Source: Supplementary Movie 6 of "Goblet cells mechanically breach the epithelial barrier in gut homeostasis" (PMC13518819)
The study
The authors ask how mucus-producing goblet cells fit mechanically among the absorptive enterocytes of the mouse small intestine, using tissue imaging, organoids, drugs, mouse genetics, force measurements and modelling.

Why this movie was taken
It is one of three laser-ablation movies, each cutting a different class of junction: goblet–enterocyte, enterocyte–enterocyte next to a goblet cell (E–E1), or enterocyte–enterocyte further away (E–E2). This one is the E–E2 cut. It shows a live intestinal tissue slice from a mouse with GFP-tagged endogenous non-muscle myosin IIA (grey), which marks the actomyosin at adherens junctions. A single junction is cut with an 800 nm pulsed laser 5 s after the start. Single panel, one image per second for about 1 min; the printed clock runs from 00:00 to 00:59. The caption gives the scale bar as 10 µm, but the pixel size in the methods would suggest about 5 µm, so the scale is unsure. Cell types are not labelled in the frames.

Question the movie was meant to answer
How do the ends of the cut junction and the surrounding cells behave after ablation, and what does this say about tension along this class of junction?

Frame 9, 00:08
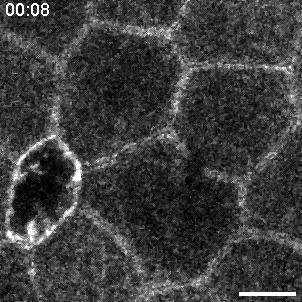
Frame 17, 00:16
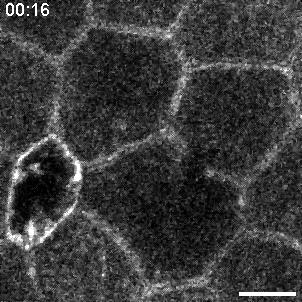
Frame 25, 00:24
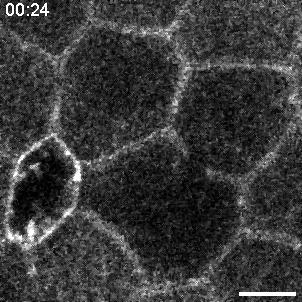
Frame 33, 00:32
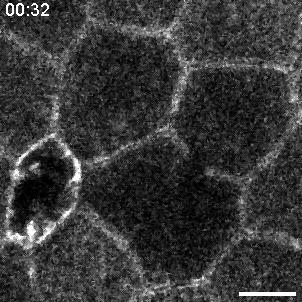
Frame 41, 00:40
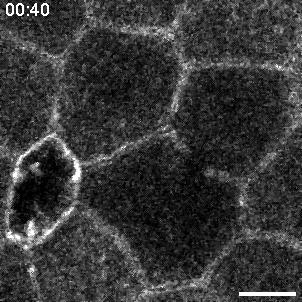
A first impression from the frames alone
Diffuse myosin IIA drains from both wounded enterocytes and stops sharply at their borders. Both cells darken over tens of seconds across their whole apical profile, while the enterocytes beside them keep their signal (earlier notes: about 30% loss relative to neighbours). The loss spreads from the gap to the far side of each cell, long after the brief laser exposure. A single small bleach would not be expected to keep removing label for this long, so the cut probably acts as a lasting sink, such as a membrane leak or disassembly of the apical meshwork. This matters for the experiment because the cut then changes the contractility or pressure of whole cells as well as one junction.

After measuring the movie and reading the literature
A junction cut slowly dims both flanking cells
In one movie where a single contact between two gut cells is cut with a laser, both of those cells lose about a third of their diffuse fluorescent myosin signal over the next minute while six neighbours do not, which may mean that the laser wounded the two cells as well as cutting their contact.

What could not be tested comes first. There is one E-E2 movie, with no dye, calcium signal, z-stack or bleach-only dose, so the cause of the effect is inferred.

What is seen is clear. After one contact between two enterocytes is cut, 2 of 2 cells sharing that contact keep losing interior myosin IIA signal, and 0 of 6 untouched enterocytes do. The two fall to 0.65 and 0.62 of their starting level and the others stay at 0.91-0.96, a relative loss of about 30%. The loss ends at the cell outlines, drift is at most half a pixel, and neighbours in the same frames exclude imaging bleach.

The reader's picture of a wave from the gap to the far side is not supported: near and far parts darken together within the 2-3 s resolution. The lower cell drains at once and levels off after about 30 s; the upper starts about 3 s later and is still falling at the end.

In the two other cuts, a black spot forms but flanking enterocytes fade no more than distant ones. Their spots are smaller, 188 and 261 px against 465 (417 if scales are matched). They are informal controls only, being other junction classes.

The simplest reading is a membrane breach with leakage of soluble myosin (0.62). Two measurements weaken it: junction peaks fall by about 10% on average (4 of 5 borders; controls -1%), and apical texture falls with the mean. Bulging out of focus or dispersal of apical myosin therefore stay open (0.17 each).

Loss of soluble label after laser wounding is known: in the fly notum it vanishes by 90 s while bound histone stays. What is left as new is a similar-looking, partial case inside a tension assay whose Methods say the dose avoids additional cell damage. I found no mention in the passages read. The image of Fig. 3n-p could not be opened.

For the recoil, the vertices open only 0.2 px in the first 10 s, near uncut pairs and the G-E cut, then reach 3.05 px without a plateau. Darkening on motionless frames already gives 1.04 px in the same tracker, and 2.7 of 4.5 px in an unfiltered one. About 2 px is real, and viscous release of tension could also produce it. This is a caution about this example movie, not about the paper's averages.

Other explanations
1. Apices of just these two cells shift or bulge out of the focal plane (a shape change, not protein loss): 0.17. For: texture and junction peaks dim too; no z-stack. Against: junction widths change little (lower-cell/upper-left-neighbour border is an exception, sigma 3.0->3.9) and the two decays are smooth and different.
2. Calcium-triggered disassembly or relocation of apical myosin in a cell that need not leak: 0.17. For: texture falls with the mean; junction peaks fall; local myosin loss at wounds is known (PMC8156316). Against: no consistent gain elsewhere in the plane (1 of 5 borders rises, by 10%), though depth is unseen.
3. Bleaching plus diffusive exchange with the bleached volume: 0.03. Against: departure only at frame 10 and decline to frame 60 in the upper cell; no cell-wide loss in Movies 4 and 5. Slow exchange along a tall cell is not fully excluded.
4. Imaging bleach, drift, global focus or scaling: 0.01. Neighbours in the same frames fall only 4-9%.
Dilution by lateral swelling cannot be the main cause: after bias correction the lower cell lengthens 1-2% and the upper cell's top edge 0.

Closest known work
Nearest: PMC8476025 (opened), pulsed-laser wounds in the fly notum: 'delayed cell lysis', soluble mCherry.NLS lost by 90 s while histone-GFP remains. Same: slow loss of a soluble label from laser-hit epithelial cells. Differs: multicellular wound with a cavitation bubble and complete loss. What is left as new: an apparently similar partial loss in 2 mouse enterocytes during a single-junction tension cut.
PMC10366990 (opened), recoil protocol: too much power damages tissue, too little only bleaches. No whole-cell loss in passages read.
PMC5964096 (opened): Dictyostelium pores close within seconds, large wounds rupture cells.
PMC8156316 (opened): myosin II leaves the wound site, locally and transiently.
PMC11023258 (opened): multiphoton membrane disruption in corneal epithelium, read by calcium. PMC12876308 (opened): laser lesions in lung slices; hours-scale repair. PMC7895973: search abstract only, on hole closure time.

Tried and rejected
Swelling of both cut cells: border shifts of 1-2 px were nearly all reproduced by fixed-geometry darkening; only the lower cell keeps a small lengthening (2.5 and 3.4 px over 178 and 156 px; bias 1.1 and 0.8). Watershed areas (+4-5%) rejected: same bias, and the control cell's segmentation jumped. A front spreading from the gap: not found. Claim that junction-bound myosin is fully kept: narrowed after counting 4 of 5 borders falling. Simple bleach account: unlikely from the late onset and Movies 4-5.

